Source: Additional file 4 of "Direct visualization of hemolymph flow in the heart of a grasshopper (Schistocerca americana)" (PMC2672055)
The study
The authors inject microbubbles into the abdomen of living male Schistocerca americana grasshoppers and use synchrotron x-ray phase-contrast imaging to follow hemolymph (insect blood) inside the opaque body.

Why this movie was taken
It is one of several recordings of bubble tracers at different places along the heart, a dorsal tube. It shows the 3rd abdominal segment in side view, dorsal up, anterior (head) to the right. Single greyscale panel, no stain or genetic marker; contrast comes from x-ray phase and absorption. Round objects are bubbles: larger air bubbles (10-150 µm) and much smaller Definity microbubbles (mostly under 10 µm). The dorsal edge of the abdomen is near the top. Diagonal lines from upper left to lower right are margins of the Kapton holding tube; spotting at upper right is residue on it. Field of view 1.3 × 0.9 mm; video recorded at 30 frames per second; the printed clock runs from 16:57:15 to 16:57:21, so playback may be slowed or repeated.

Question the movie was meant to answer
How do bubbles in and around the heart move in this segment, in which directions, and is there net transport?

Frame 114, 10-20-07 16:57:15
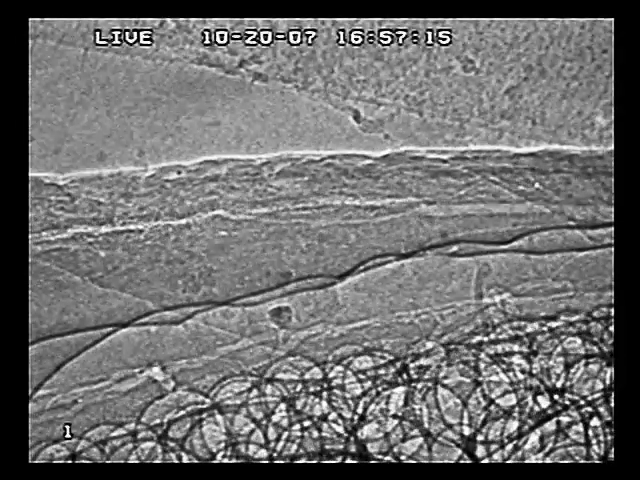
The system is the dorsal circulation of a living grasshopper. The heart is a muscular tube beneath the dorsal body wall, open to the surrounding hemocoel through valved openings, the ostia. In the textbook account for insects, hemolymph enters through the ostia as the heart relaxes, and waves of contraction drive it forward through the aorta toward the head; alary muscles and the dorsal diaphragm support the heart. Hemolymph itself gives almost no x-ray contrast, so injected gas bubbles report its motion. The experiment asks whether they travel steadily headward, reverse or merely oscillate with each beat, and whether any displacement remains afterwards.

Here the cuticle forms the bright dorsal boundary, with layered integument and probably muscle beneath it. The heart probably lies in the smooth band between the fine bright strand below those layers and the paired dark lines. As the recording opens, one bubble about 45 µm wide appears inside this band, runs headward by about 130 µm in roughly a fifteenth of a second while the tissue around it stays still, and is lost within the next few video frames. So fast a run through quiet tissue means flowing fluid. The band's exact walls, and what the paired lines are, remain uncertain. Most ventrally, large gas bubbles, many about 100 µm across, are crowded and overlap in projection, probably outside the heart. Definity microbubbles are not clearly resolved.

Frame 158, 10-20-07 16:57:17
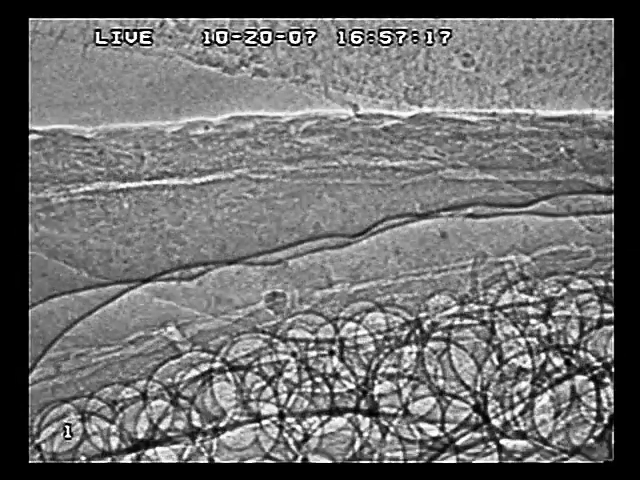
The abdomen is moving as a whole, and this largely masks the heartbeat. Against the fixed tube margin, the dorsal wall first sinks slightly, then lifts to end roughly 100 µm above its starting level, mostly late in the interval, while its landmarks also shift headward by about 60 µm. In grasshoppers, muscles pump the abdomen for ventilation, so this is probably a compression and re-expansion; a postural movement would look similar.

The heart also shows itself once. About 1.3 seconds after the first run, a bubble stands out sharply for a moment in the band between strand and paired lines, then is lost as flow speeds up again. A bubble is sharp only when nearly still, so this is probably the turning point of another pulse, though its direction cannot be read here.

The internal tissues do not move as one rigid block. The crowded ventral bubbles withdraw behind a straight margin around the time of this pulse, when the wall is also at its lowest, then come back up. The small dark body overlaps the paired lines before separating ventrally from them. Some deep strands below the lines look like blunt-ended tubes, perhaps Malpighian tubules or tracheae.

No bubble can be followed through the crowd, and the body's headward shift is not evidence of net flow.

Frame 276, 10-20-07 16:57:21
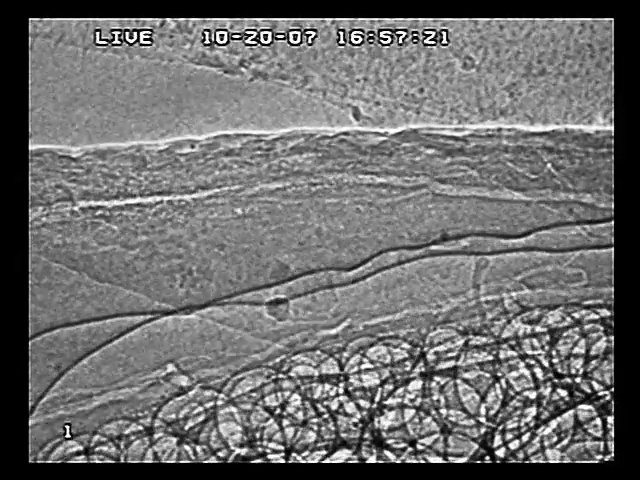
The heart beats three times here, and each beat drives bubbles headward and then lets them fall back. Bubbles about 35-60 µm wide appear in the band between strand and paired lines at intervals of roughly 1.2-1.3 seconds. In the clearest beat one runs about 230 µm headward in just over a tenth of a second, at first about 2 mm/s, stops, then moves tailward by more than 50 µm and is lost from view. In the beat before, another slows to a stop after about 90 µm and fades. Between beats the band holds no visible bubble, so flow is oscillating with no steady headward stream.

The abdomen is meanwhile pumped on a slower cycle, which favours ventilation over a single postural shift: the dorsal wall sinks, lifts by roughly 140 µm, then sinks again, ending about 40 µm below its starting level.

The paired lines move toward the wall with each beat, and the crowded ventral bubbles draw back behind their straight margin three times, once per beat. The margin may be the dorsal diaphragm or a gut wall; the match with the beat makes the heart the likelier driver than gut movement. Blunt, looping tubes, probably fluid-filled Malpighian tubules, bend and straighten as they are uncovered.

The small dark body keeps its place along the body axis, but its dark centre is unlike a gas bubble, so it is probably tissue and says little about transport.

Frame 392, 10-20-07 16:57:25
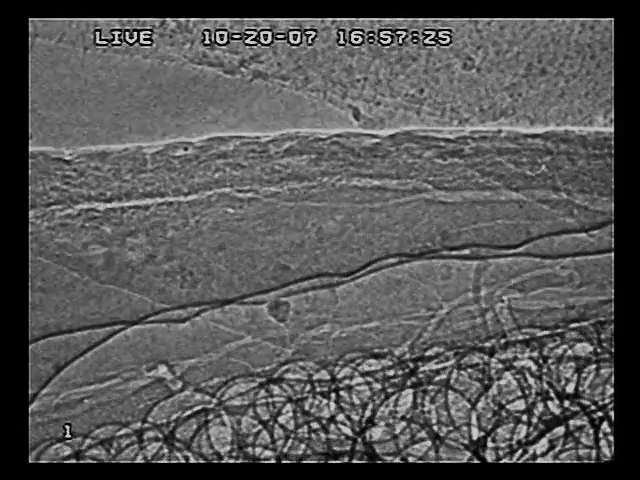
Four heartbeats pass, spaced 1.0-1.2 seconds apart, and the heart again pushes bubbles forward and then lets them back. In the clearest beat, several bubbles move headward at about 1.6-2.7 mm/s. The trailing pair then stops dead while the leading one still creeps on by about 50 µm, and within the next fifteenth of a second the pair is sliding tailward. They are soon too blurred or too far away to see, and the band empties until the next beat.

The wall holds nearly still for over a second early in the interval, and this lets the heartbeat be separated from breathing. The band between strand and paired lines narrows from about 160 to 125 µm in roughly 0.4 seconds, then widens again, with the bubbles surging early in the narrowing. This is what a heart contracting and refilling should do, so the band probably contains the heart, though the lines could be diaphragm or other membranes lifted by it. The crowded ventral bubbles retreat behind their straight margin once per beat, which ties that movement to the heart too.

The abdomen also makes one pumping stroke, probably ventilatory: the wall rises about 90-100 µm in under a second, then settles over nearly two. The small dark body rises only about 35 µm and ends within about 10 µm of where it began, sliding past the lines as it does so.

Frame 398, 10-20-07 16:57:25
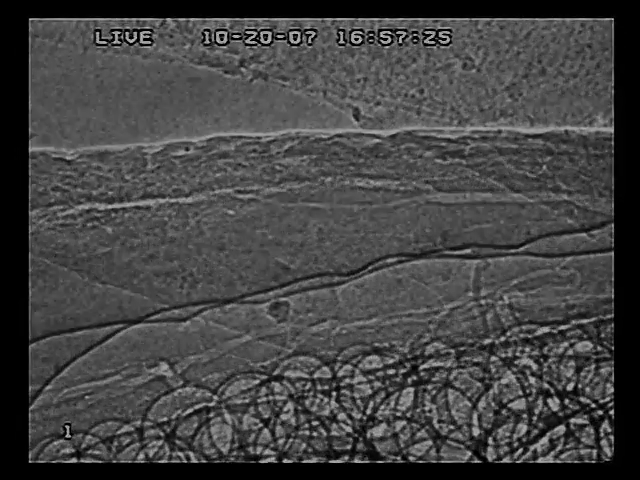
The heart is on the return phase of a beat while the body wall rests between pumping strokes. As this interval of about a fifth of a second opens, two neighbouring bubbles, roughly 50-70 µm wide, slide tailward by 30-40 µm between successive views and are gone from the band moments later, so hemolymph there is moving backward, away from the head. They probably leave toward the tail or move too fast to stay sharp; the dimming image limits the view.

Everything around them is nearly still. The dorsal wall, paired lines and small dark body hold their positions, with the lines at about their closest to the wall, as expected near the end of a contraction. The crowded ventral bubbles also stay put behind their straight margin to within a few micrometres. The bubbles in the band therefore move through quiet tissue, which makes their reversal a flow and not a body movement, while the ventral mass outside takes no part in it. The tubes look fainter only because the whole image dims, so they have not withdrawn.

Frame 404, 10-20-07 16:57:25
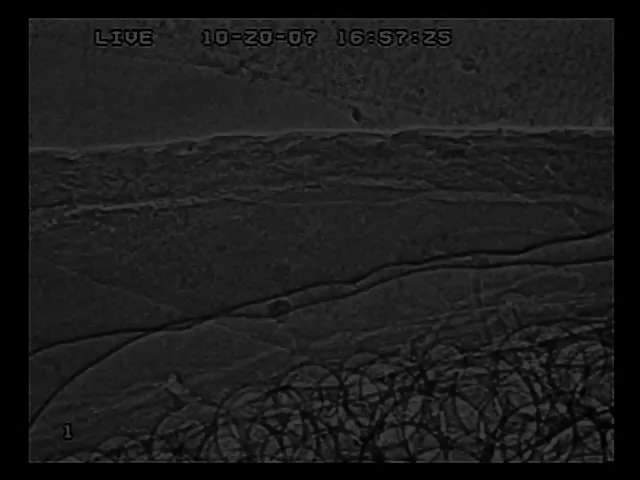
The deep tissues sink away from a dorsal wall that stays put, so this is not the pumping stroke carrying everything along. It probably marks the heart starting to refill: the paired lines, which came closest to the wall at the end of the last contraction, sink about 12-22 µm in roughly a fifth of a second, more toward the tail, and so widen the band above them. The same sinking has followed every earlier beat.

The bright branched strand beside the ventral bubbles sinks about 20 µm and slips slightly less than that headward, and the nearby bubble outlines follow by 10-15 µm in each direction. The small dark body holds its position as the lines descend past it, so it is probably not attached to them, which supports separate sliding layers. Pressure redistribution or gut movement could add to the shift.

No bubble can be seen moving in the band during this refilling, although the fading image would hide a faint or fast one. The ventral bubbles shift together with the tissue and none streams past its neighbours, so their small headward movement is not evidence of net hemolymph transport.

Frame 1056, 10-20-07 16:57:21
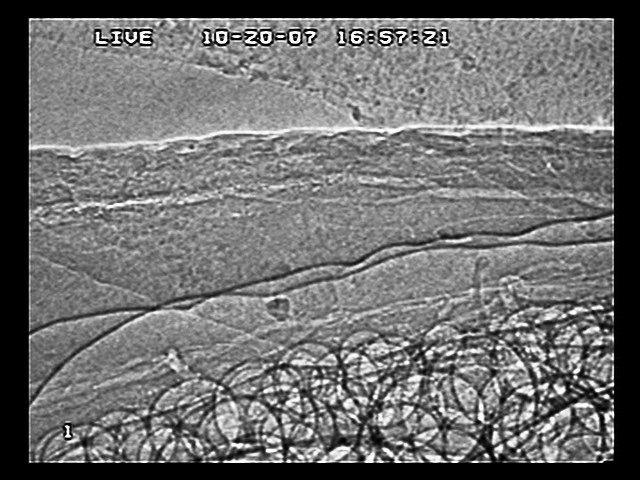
The recording has been replayed at about one-third speed, from 16:57:15 to 16:57:21, so this is not new behaviour, but the slower view shows the heart at work more clearly. Five pulses pass through the band between strand and paired lines, about 1.2-1.4 seconds apart in true time. Where the bubbles can be followed, they run headward, slow, stop and turn back toward the tail within about a fifth of a second. The longest run seen is about 230 µm. In some pulses a bubble is caught only at the turning point. The flow in this segment is thus mainly to and fro. No individual can be recognised from one beat to the next, so a small net drift cannot be excluded.

The replay stops between beats, with no bubble showing in the band. Compared with 16:57:25, the paired lines here lie 35-40 µm nearer the wall, as do the branched strand and the bubble mass, while the wall differs by only a few micrometres. Part of this is the phase of the beat, but the whole cycle of the lines also lies deeper by 16:57:25, perhaps because visceral or hemolymph pressure shifts slowly.

The small dark body occupies nearly the same place at both times, which fits tissue better than a drifting tracer.

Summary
In the textbook insect plan, a dorsal tubular heart takes in hemolymph through ostia and pumps it headward. Here two rhythms overlap. The abdomen pumps slowly, probably for ventilation: the dorsal wall rises three times in ten seconds, once by about 140 µm and later by about 90-100 µm. The heart beats faster, with nine pulses about 1.0-1.4 seconds apart, or roughly 50 per minute, close to the 0.92 per second reported earlier for Schistocerca (PMC10036482).

At each pulse, bubbles about 35-70 µm wide appear in the band between a bright dorsal strand and the paired dark lines, which is probably where the heart lies. While the wall is still, this band narrows from about 160 to 125 µm in about 0.4 seconds and widens again, as a contracting and refilling heart should. The crowded ventral bubbles withdraw behind a straight margin and return once per beat. Blunt tubes, probably Malpighian tubules, bend as this happens. The movie then replays 16:57:15 to 16:57:21 at about one-third speed.

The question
Bubbles in the heart band oscillate. In the pulses where they can be followed they run headward at about 2 mm/s, by up to about 230 µm, slow, stop and turn tailward, all within about a fifth of a second; at 16:57:25 the tailward return is seen while the surrounding tissue is still. No steady headward stream is seen, which agrees with the movie's own title card, "Oscillatory flow 1". Net transport looks small or absent, but it is not strictly measured: bubbles vanish from view between pulses, individuals cannot be matched from beat to beat, and some leading ones reach the headward edge of the view. Outside the heart, the crowded ventral bubbles move mainly ventrally and dorsally with the tissue and do not stream. Definity microbubbles are unresolved, and the small dark body is probably tissue, not a tracer.

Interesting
1. Bubbles turn tailward before the band has finished narrowing. The order is fairly certain where both are seen; the cause is not. Contraction farther forward, or resistance ahead, may push fluid back while this segment is still squeezing. Recording several segments at once, with pressure, would test this.

2. The bubble mass outside the heart retreats with every beat, even when the wall is still. The timing is fairly certain; the link is probably mechanical, through the diaphragm or shared pressure. Stopping the heart without stopping ventilation should abolish it, and silencing the gut should not.

3. The paired lines cross, spread and slide past the small dark body. They are probably edges of separate membranes, perhaps air sacs or diaphragm; moderate confidence for separate layers, low for identity. Stereo x-ray imaging, or tomography followed by dissection, would test this.

